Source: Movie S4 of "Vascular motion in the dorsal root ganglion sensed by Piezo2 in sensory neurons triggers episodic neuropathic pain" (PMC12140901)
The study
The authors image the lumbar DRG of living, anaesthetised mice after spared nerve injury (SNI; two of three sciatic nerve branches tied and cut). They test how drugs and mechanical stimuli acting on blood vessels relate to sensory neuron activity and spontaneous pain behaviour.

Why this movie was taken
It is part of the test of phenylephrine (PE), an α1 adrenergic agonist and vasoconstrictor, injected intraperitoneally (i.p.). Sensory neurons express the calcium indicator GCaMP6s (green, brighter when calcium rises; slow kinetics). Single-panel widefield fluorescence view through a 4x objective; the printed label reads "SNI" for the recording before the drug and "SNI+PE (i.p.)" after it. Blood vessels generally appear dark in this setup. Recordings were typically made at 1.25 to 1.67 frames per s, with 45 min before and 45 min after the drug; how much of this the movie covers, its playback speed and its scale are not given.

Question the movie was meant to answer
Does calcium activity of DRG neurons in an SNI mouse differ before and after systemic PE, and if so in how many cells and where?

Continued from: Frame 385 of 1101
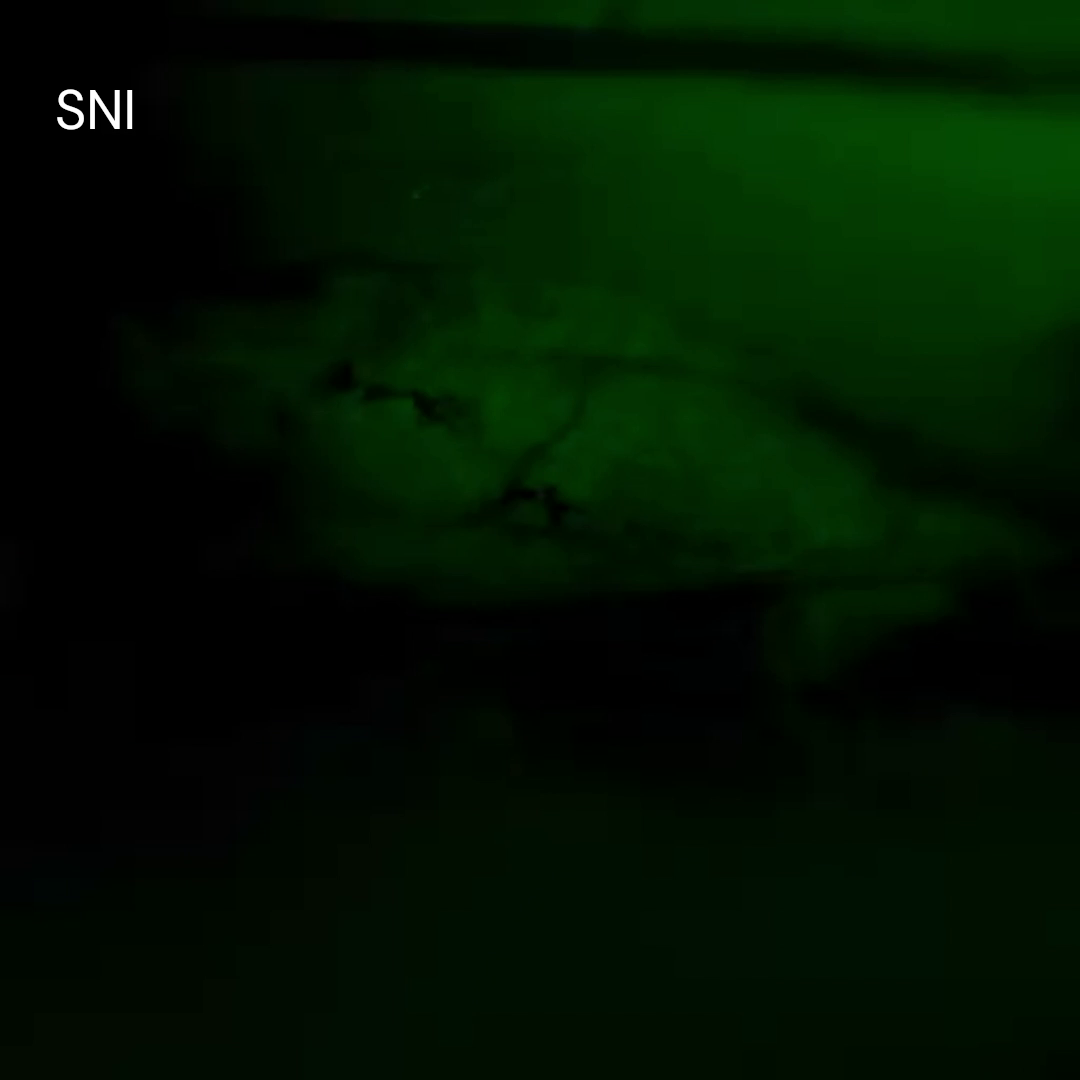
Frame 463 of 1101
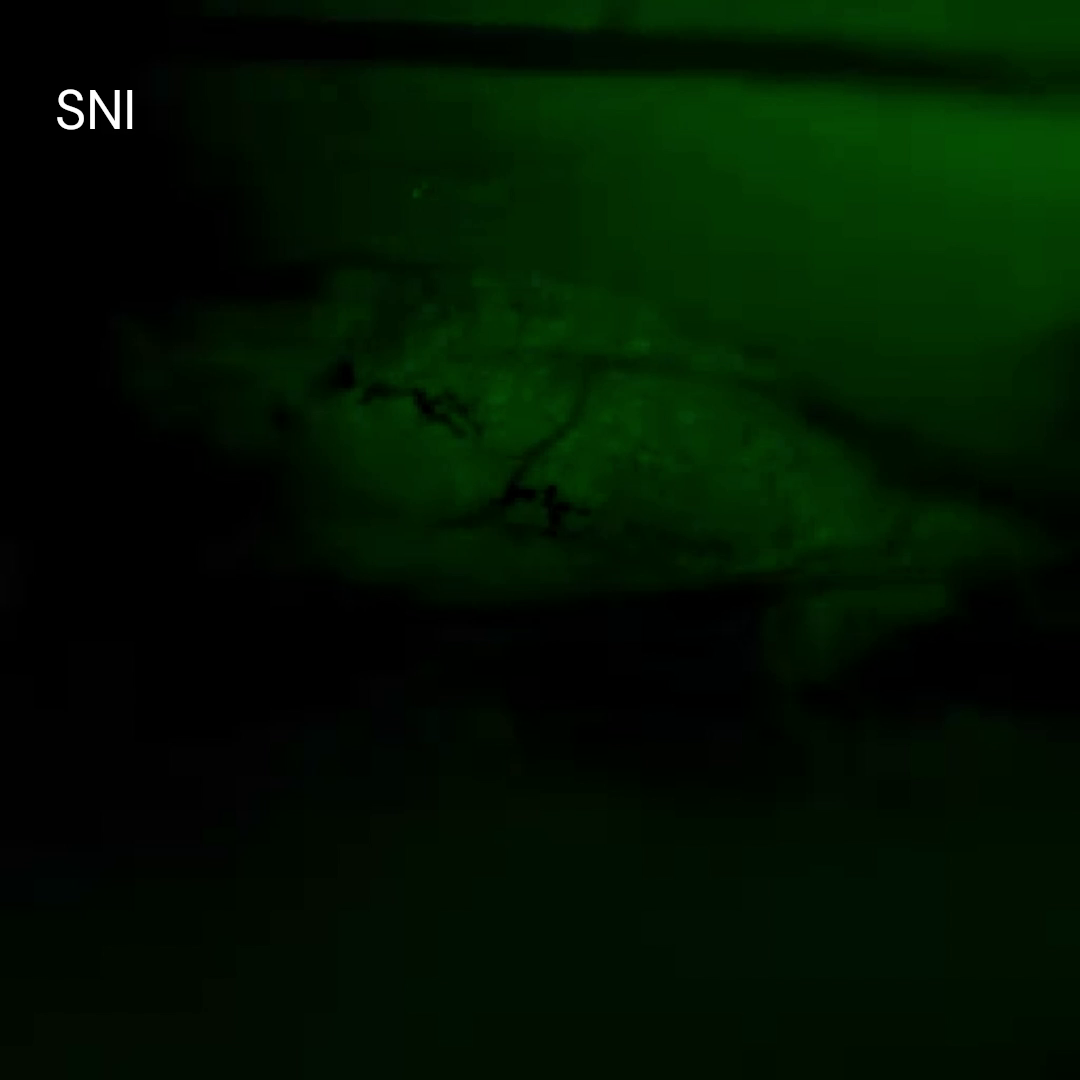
Injured neurons fire again before PE, now as brief, scattered transients rather than a large burst. One soma between the tortuous and crossing vessels, at the site of the brief flash seen while the marginal group was lit, brightens and is back near baseline within about eight frames. As it fades, a signal from one or a few neurons beyond the dark marginal band, already faintly raised, reaches its brightest and then recovers over a similar span. After that, no further clear transient appears up to now; small stepwise brightenings near the band are too weak to count as firing.

Each transient probably reflects a short spike train followed by calcium clearance. The two sites overlap in time with no lit cells bridging them, which could mean independent ectopic firing or a weak common drive. The flashing soma has fired alone twice, so a neuron can discharge repeatedly without starting a cluster. The stable bright patch noted at the start still does not change.

The widespread mottling and sharper vessel edges return together, mainly through image sharpness, so they show neither ganglion-wide activation nor a vascular change.

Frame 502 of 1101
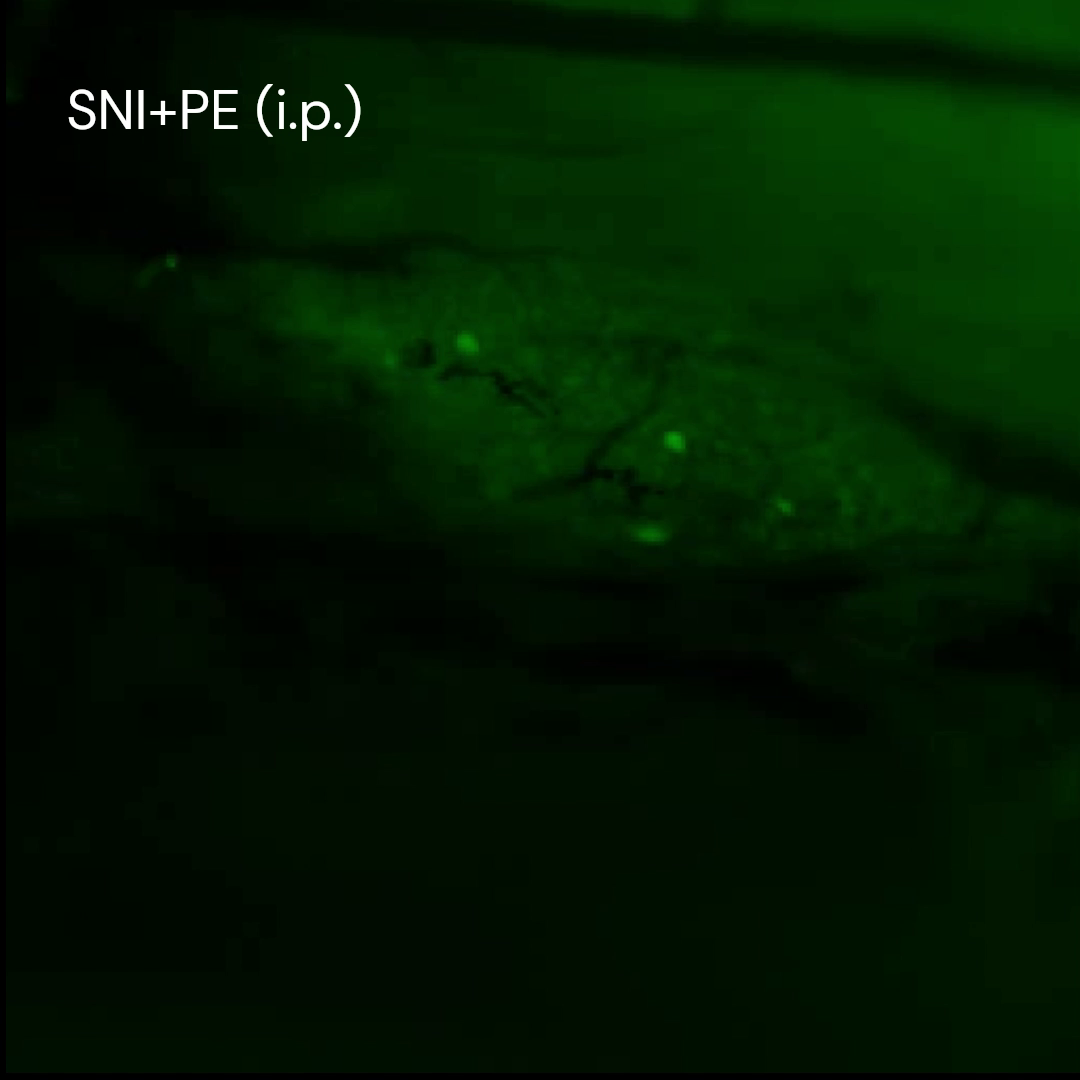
The injured ganglion is now recorded after systemic PE, and several well-separated sensory neurons already hold high calcium or a high indicator signal. Before the drug, activity had settled: no new transient appeared and no group was recruited. Now one soma is strongly lit beside the tortuous vessel and another just beyond the crossing vessel. An elongated signal shines at the margin next to the branched vessel, with a smaller spot or pair toward the tapering end.

The lit cells are few and scattered along the ganglion, unlike the earlier clusters, which would fit a drive reaching many places, such as vascular constriction or α1 action on the neurons themselves. Spontaneous firing unrelated to PE remains possible: the recording jumps, so their onset is unseen, and one moment can't separate transients from sustained calcium. The view has changed too: tissue around the tortuous-vessel end is about twice as bright as before, so neurons there are easier to see.

The crossing vessel is fainter but no narrower than before the drug. Constriction would predict narrowing, so it is not supported here, although the ganglion has shifted and probably sits at a different focus, which could hide a small change.

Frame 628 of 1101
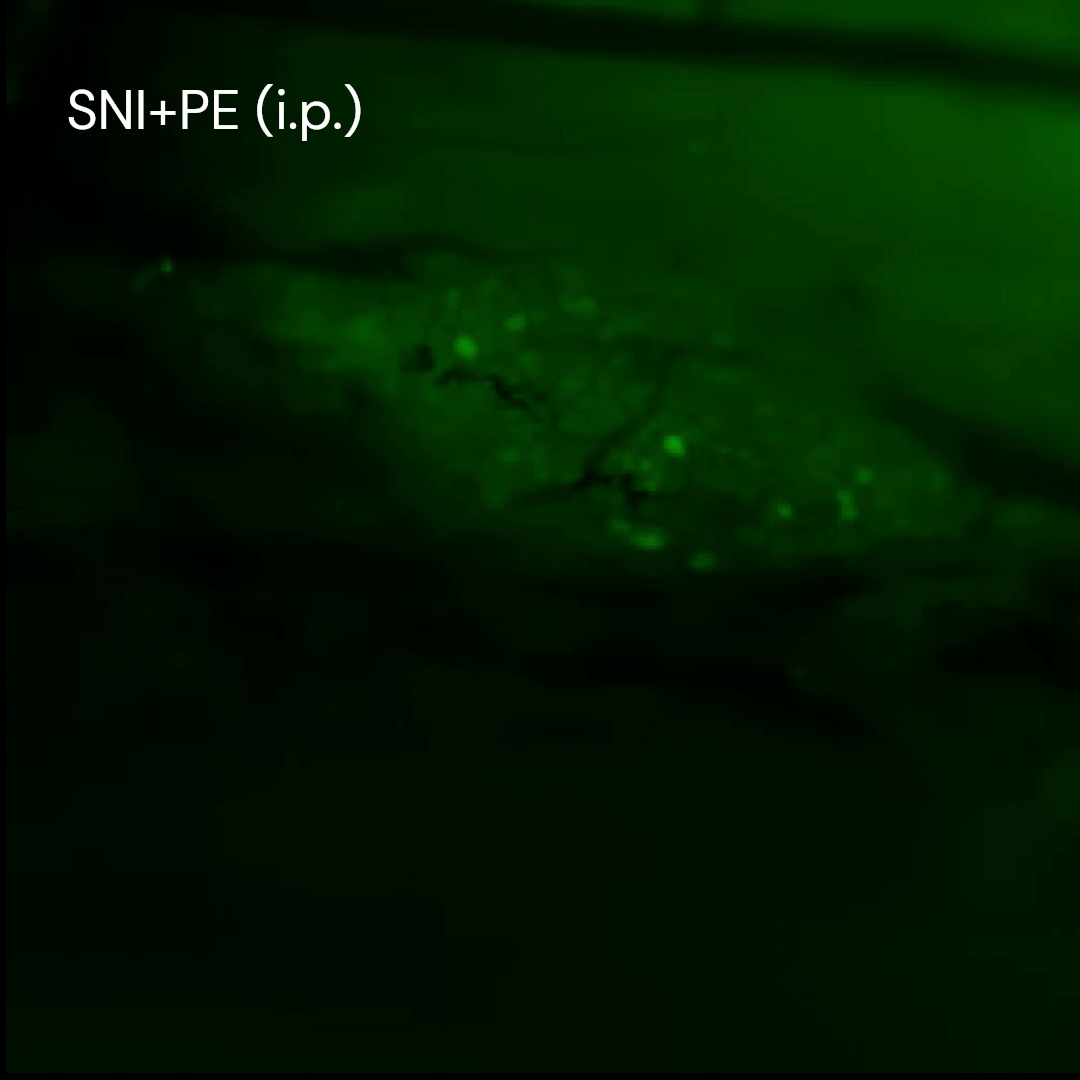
Systemic PE is now followed by a large clustered discharge. On the tortuous-vessel side of the ganglion, one soma at the margin raises calcium first, and within a few frames a second group starts nearer that end. Neurons between and around the two then join, bringing the total there to about 25, while some early responders dim. A few neurons near the far end begin to rise slowly while this burst is still building or at its height; others around the branched vessel and margin follow as it fades, and both remain lit now.

Starting at two sites and filling in later fits a shared drive reaching cells with different thresholds, perhaps with local coupling. The overlap with the far end also fits a drive reaching the whole ganglion with differing delays. The burst involves more neurons than any before PE, but one event can't prove a drug effect: this end was dimmer in the earlier recording, so activity there could have been missed, and another SNI recording from this study, not described as PE-treated, shows a cluster of about 20. Vessel calibre shows no clear change.

The scattered bright cells I linked to PE barely change throughout, so they more likely reflect sustained calcium or high baseline indicator signal than fresh transients.

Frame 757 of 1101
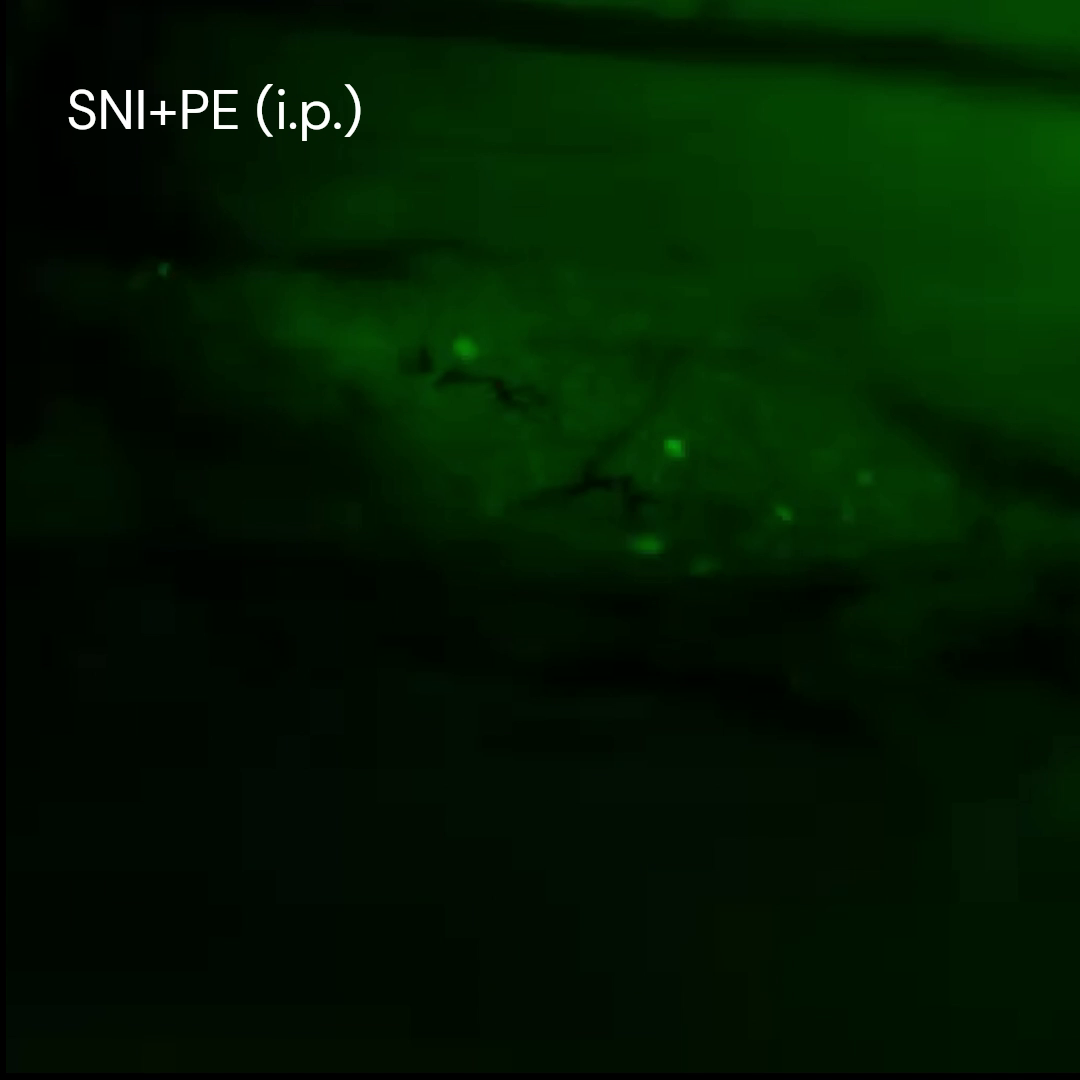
The ganglion winds down after its large post-PE burst, and no new group of neurons is recruited. The late responders around the branched vessel, the pair near the far end and the last somata on the tortuous-vessel side lose GCaMP6s signal gradually, as expected if firing has slowed and calcium is being extruded. One marginal soma near the branched vessel is the exception: it climbs for some 40 frames more, then declines only slowly and stays above its starting level. The elongated marginal signal separates two further behaviours: its fainter end rises briefly and fades, while its brighter end persists, so a transiently active neuron probably lay next to a steadily bright one.

The strongest somata, beside the tortuous vessel and beyond the crossing vessel, stay lit after their neighbours recover. That steadiness strengthens the case for high indicator content or chronically raised calcium, perhaps in stressed cells, though tonic firing can't be excluded. Similar steadily bright somata persist in another SNI recording from this study made without PE, so they needn't be a drug effect.

PE therefore hasn't produced continuous ganglion-wide firing; activity still comes as a bounded episode. The final loss of faint somata and vessel detail is abrupt and widespread, probably compression or focus, so neither complete recovery nor a calibre change can be judged there.

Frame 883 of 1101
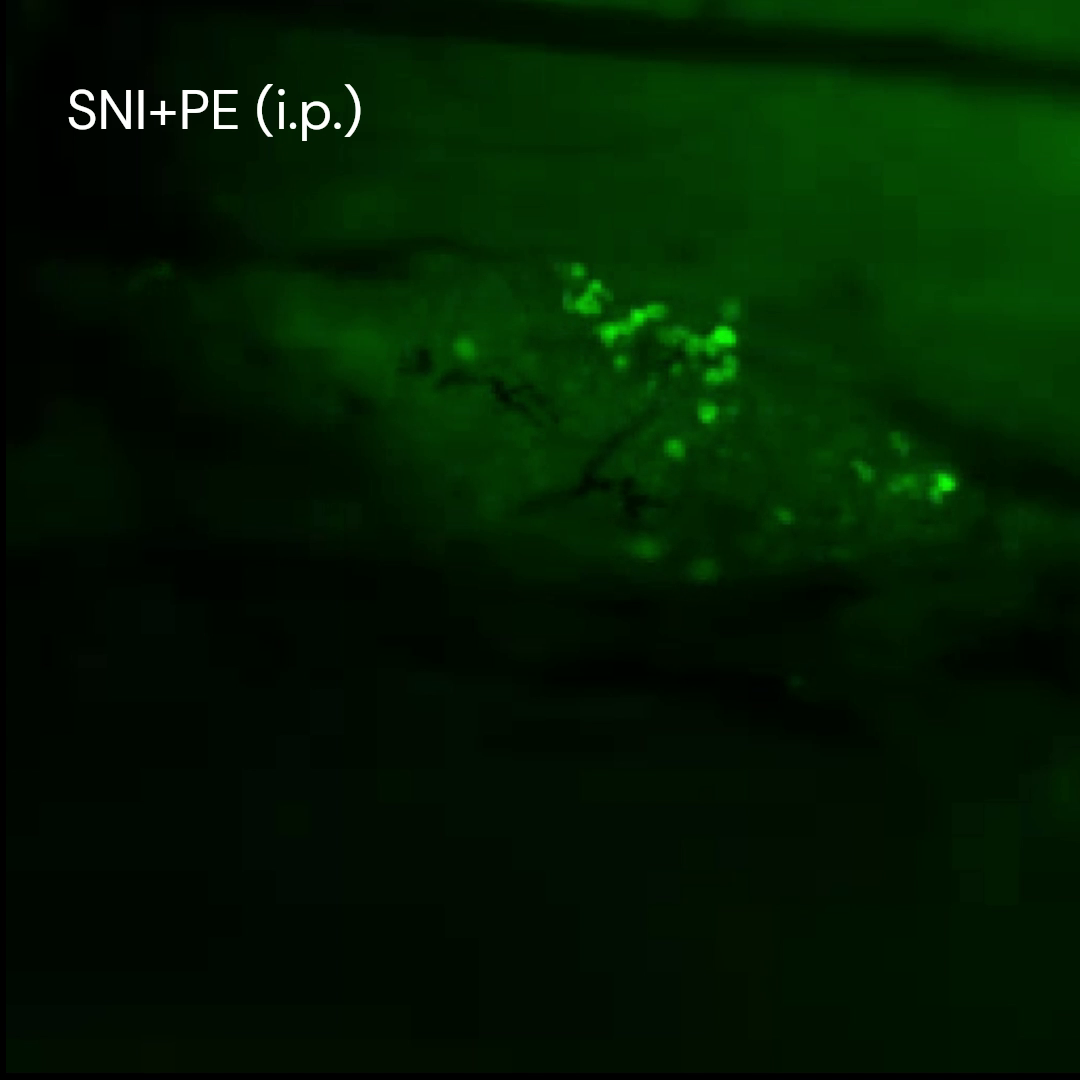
A second large clustered discharge follows PE, so the post-drug activity recurs after a rest. The ganglion first stays quiet, with no new transients. Then two or three somata raise calcium together at the margin, where the crossing vessel approaches it. Recruitment is rapid: within about 25 frames, probably 20 or so neurons light along that margin in both directions and inward. A strongly lit soma near the far end starts within about eight frames of the first marginal cells, when only a handful of those are lit, and about five cells are active around it now. Most are still bright, so the burst has not yet wound down.

The marginal neurons could be recruited by local spread of potassium, ATP or satellite-glial coupling, although their order of recruitment does not form a clean outward wave. The far-end group starts almost as early, with no lit bridge between, which again favours a shared drive. Mechanical effects of vessel constriction, or sympathetic and direct α1 input, could supply it. The starting point near a vessel is suggestive only, since the vessels show no clear calibre change. Repetition makes a PE effect more plausible, without excluding spontaneous bursting.

The steadily bright soma beyond the crossing vessel barely changes despite its active neighbours, further evidence that its signal is not part of these bursts.

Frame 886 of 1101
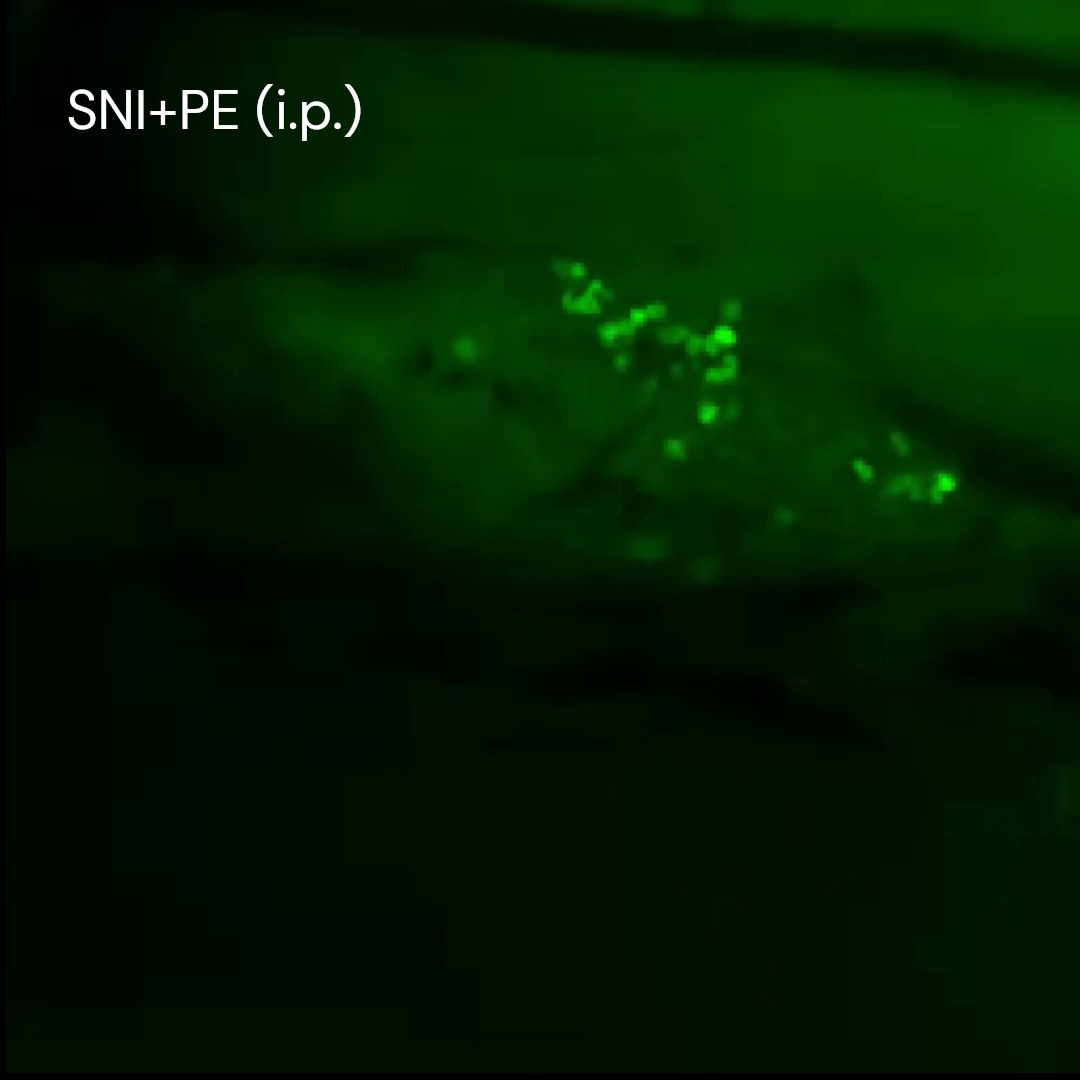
The second post-PE discharge is still recruiting over this very short interval. The neurons along the margin keep their calcium raised, while near the far end the group is growing: one soma at its inner edge lights where none stood out before, and two or three of its neighbours brighten. The margin has thus largely filled while the far end is still filling, as expected if one drive reaches both places but the far-end cells have higher thresholds or longer delays; recruitment by neighbours within the far-end group is also possible.

Fainter somata near the branched vessel look dimmer, but they do so in an abrupt step in which fine texture is lost across the ganglion, so this probably comes from compression and doesn't show recovery. The far-end brightening continues just after that step, so it is not explained by it. The tortuous and branched vessels fade in the same step, which can't be read as constriction by PE.

